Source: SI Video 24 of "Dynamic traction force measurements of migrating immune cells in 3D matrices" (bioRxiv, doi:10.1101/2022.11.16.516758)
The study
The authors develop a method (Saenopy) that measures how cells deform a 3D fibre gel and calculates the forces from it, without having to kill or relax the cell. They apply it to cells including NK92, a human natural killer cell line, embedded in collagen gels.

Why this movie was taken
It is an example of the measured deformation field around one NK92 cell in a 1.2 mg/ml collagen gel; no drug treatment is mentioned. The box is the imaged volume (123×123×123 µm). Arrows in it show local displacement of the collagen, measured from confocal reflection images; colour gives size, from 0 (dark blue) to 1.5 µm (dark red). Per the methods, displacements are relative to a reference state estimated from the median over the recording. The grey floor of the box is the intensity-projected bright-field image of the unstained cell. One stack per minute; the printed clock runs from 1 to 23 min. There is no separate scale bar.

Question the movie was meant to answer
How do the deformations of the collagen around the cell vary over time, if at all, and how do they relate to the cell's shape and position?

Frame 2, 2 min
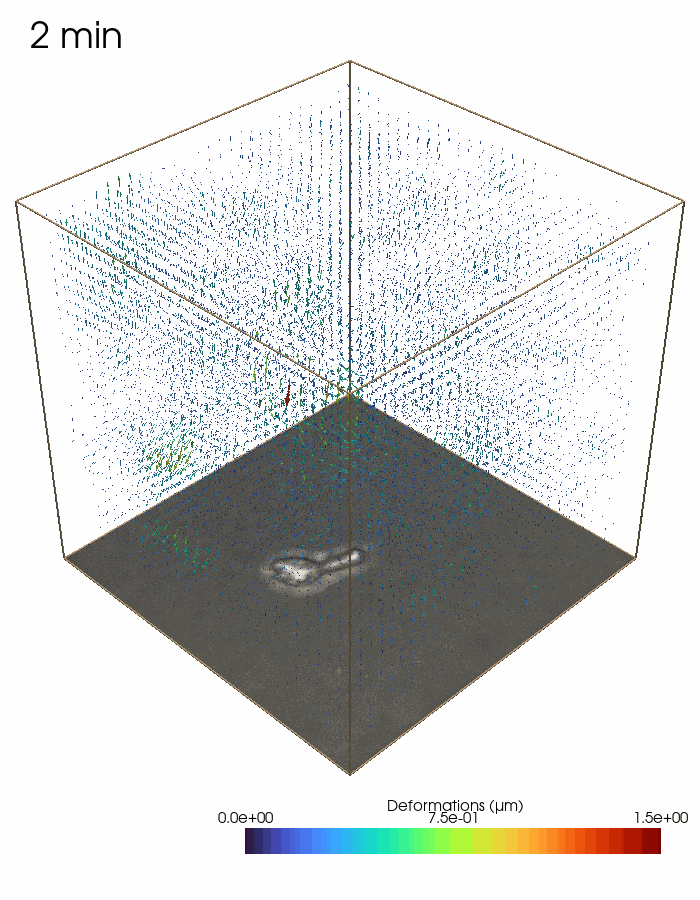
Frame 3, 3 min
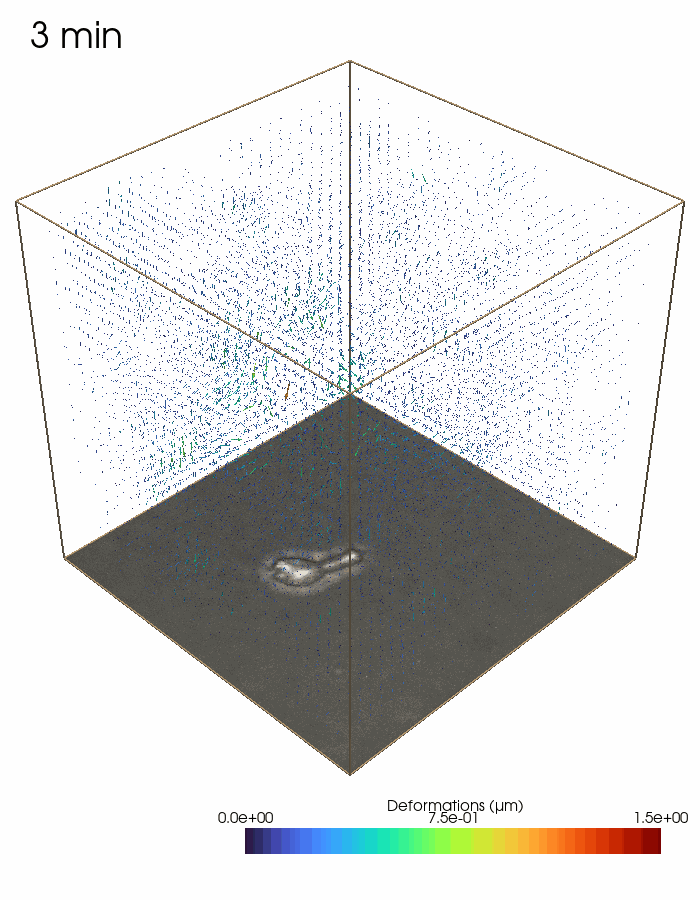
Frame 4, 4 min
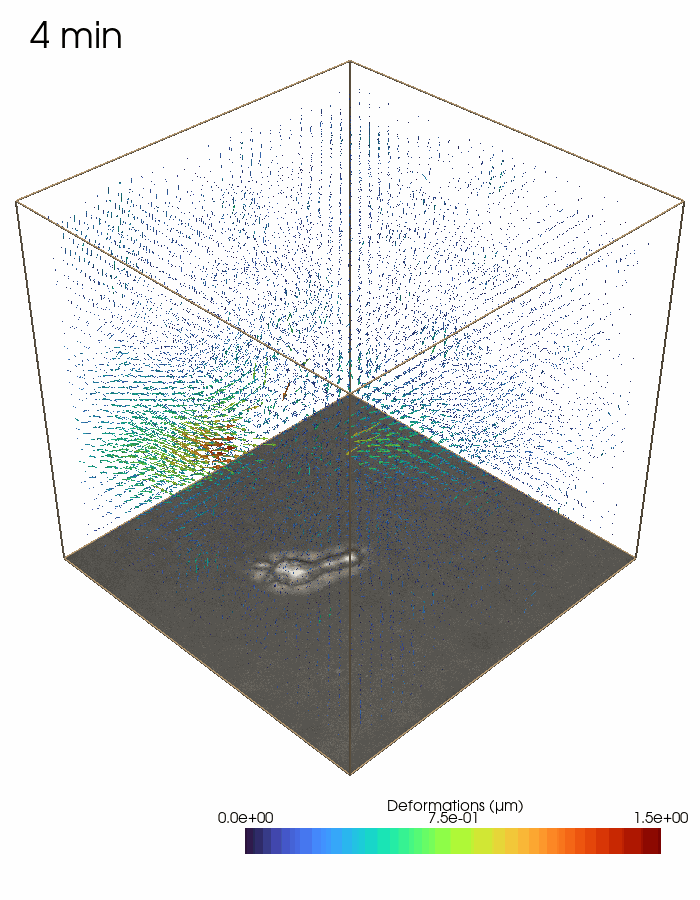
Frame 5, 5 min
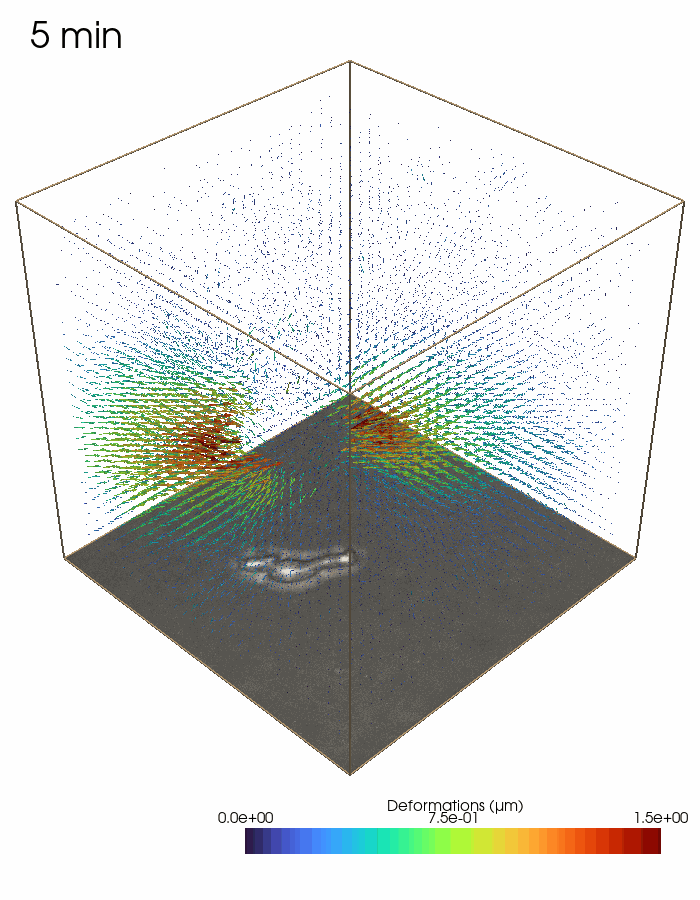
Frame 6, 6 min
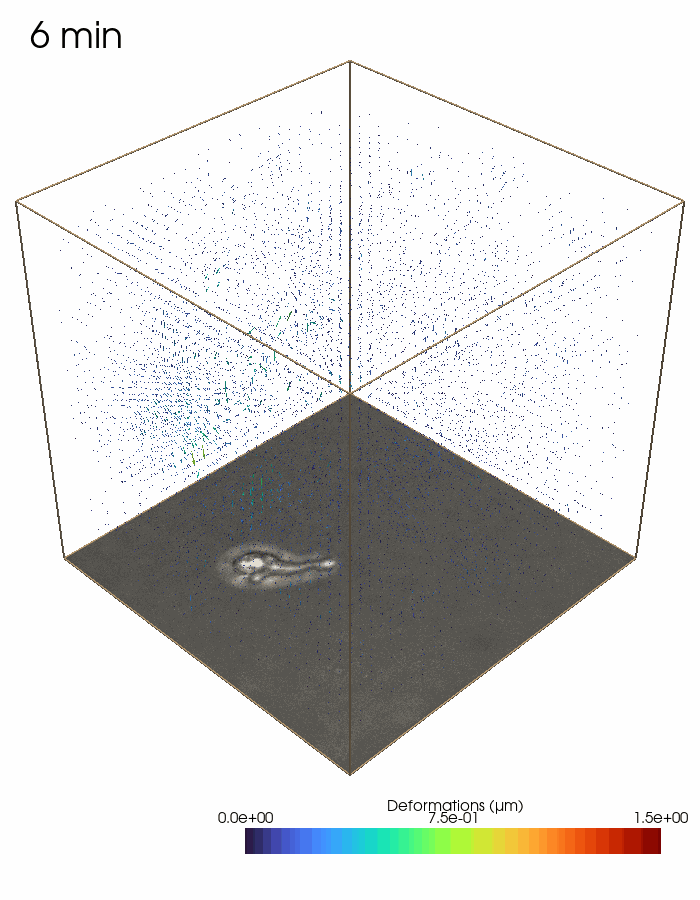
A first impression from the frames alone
Rear tip moves against its recoiling fibres, so the rear grip probably slipped while the front may have kept hold. Seen: at 5 min both fields point inward at up to about 1.5 µm. By 6 min both have collapsed, the rear tip has drawn in by about 5 µm, and the front edge has advanced about 2 µm. Established: released elastic fibres move back outward. Inference: at the rear, fibres and cell tip moved in opposite directions, so that contact must have slid or detached. At the front both moved outward by similar amounts, so the leading edge could have ridden the recoiling fibres without much new protrusion. This would narrow the notes' open choice between myosin relaxation and grip loss: some rear slip is needed, although myosin could also have relaxed. The 2 µm advance and 1.5 µm recoil are close to the reading error.

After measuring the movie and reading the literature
One cell's tail withdrew before collagen sprang back
One natural killer cell pulled the surrounding collagen inward from both ends; this movie shows the cell one minute late, and a sister movie of the same cell shows that its tail had already drawn in by about 9 µm when the pull was strongest and was about 4 µm further in a minute later, when the collagen had sprung back.

A natural killer cell squeezing through collagen pulls the gel inward at both ends, then lets go. The first reader compared clock 5 with clock 6 and argued that the tail moved inward while its fibres sprang outward, so the rear grip must have slipped, whereas the front may have ridden the recoil. Everything below is one burst in one cell unless stated. No adhesion or myosin marker exists, so cause is untested.

The events are real: both fields collapse in one frame and the tail draws in. The timing is not what Video 24 shows. Video 20 is the same cell, and its outlines match the Video 24 cell one label later, although the arrows peak at 5 min in both. Video 20's raw reflection images decide between them. With arrows masked, collagen recoils between labels 5 and 6, by 0.80 µm at the front and 0.25 µm at the rear, against about 0.1 µm in distant gel. The reflecting tail tip has left its label-4 site by label 5, falling from 61 to the background level of 38. Video 25 shows the peak field over the earlier stack, tail still in place. A whole-cell correlation was indecisive. Hence the cell images in Videos 24-25, and the matching floor picture in Video 26, lag the arrows by one minute.

Correctly paired, the tail withdrew 9.5 µm in the minute up to peak field and 4.3 µm during recoil, of which 2.4 µm reversed a minute later; the front advanced 3.4 and then 2.4 µm. So the tail and its fibres do move in opposite directions in the true recoil minute, but the stronger evidence for rear slip, detachment or thinning is the 9.5 µm slide past fibres that moved little more than 1 µm. Raw rear loading in that minute is only 0.12 µm, near noise, so "still loading" rests mainly on the published arrows. The front claim loses its basis; in the true minute, riding is possible but near the error. Grip loss as the cause of the force drop is undecided.

One lead: at peak, rear displacement is largest 15-20 µm behind the visible tip. An unseen thread, or 12 µm averaging and projection, could explain it.

In a second cell (Video 21) the tail also slid about 9-11 µm past nearly still fibres, but opposite fibre motion appeared in at most one of two retractions, at noise level.

Fig. 2 plots the burst; passages read do not discuss tail slip or the lag. SI figures were not opened. Stretch, trailing-edge failure and recoil are established in mesenchymal cells (PMC6414652). This is a one-cell immune example of a known kind, plus a caution about relating shape to force minute by minute in Videos 24-26.

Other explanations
(1) Display mismatch explains the opposition read at clock 5-6. Shown for the timing, about 95%; against it only the indecisive correlation of a check. It does not remove the 9.5 µm rear slide.
(2) The visible tip is not the mechanical end: a thin retraction thread or attached strands hold collagen 15-20 µm behind it. For: the rear maximum shifts back as the tip withdraws. Against: nothing is visible there. About 30%; can coexist with slip of the visible tail.
(3) Low displacement near the tip is averaging or projection. For: 12 µm windows, 60% overlap, low-confidence vectors dropped, maximum-projected arrows. About 50% for the 15-20 µm gap; it cannot produce tip movement.
(4) Myosin relaxation alone with an intact rear grip. Against: the tip would have stayed with its fibres, and it moved several times further, in the loading minute too. About 10% as the sole cause; relaxation together with slip is not excluded.
(5) Tip motion is focus, tilt or outline error. For: the label-5 tip is blurred and part of the 4.3 µm step reverses. Against, for the 9.5 µm step: two renderings and the reflecting spot agree. Under 5% for 9.5 µm; about 25% for much of the 4.3 µm.

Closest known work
PMC6414652 (opened, passages read), the nearest: fibroblasts and other mesenchymal cells in aligned synthetic fibres stretch the matrix, then trailing-edge adhesion failure triggers recoil and a forward jump; actin and paxillin puncta stay on the matrix. Same: contractile stretch, rear release, recoil. Differs and is left as new: one NK cell in collagen, a burst of minutes, a two-ended field, and most tail withdrawal before peak field rather than simultaneous with recoil. No adhesion label here, so the shared mechanism is untested.
Openings only, not tests: PMC6863396 (RhoA/ROCK- and caveola-driven rear retraction in 3D), PMC10431918 (CD31 and neutrophil uropod detachment), PMC4643399 (pliable collagen promotes adhesion retraction).

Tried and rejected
Edge and halo thresholding of the floor image gave unstable outlines; Video 20's clean bright-field was used instead. Whole-cell correlation of reflection with outlines did not settle the pairing at label 5 (0.462 earlier minute, 0.440 same minute); the tip-patch test did. Fibre tracking with one window per region gave the same recoil minute. Video 21 fibre motion was too small, and focus too variable, to test recoil.

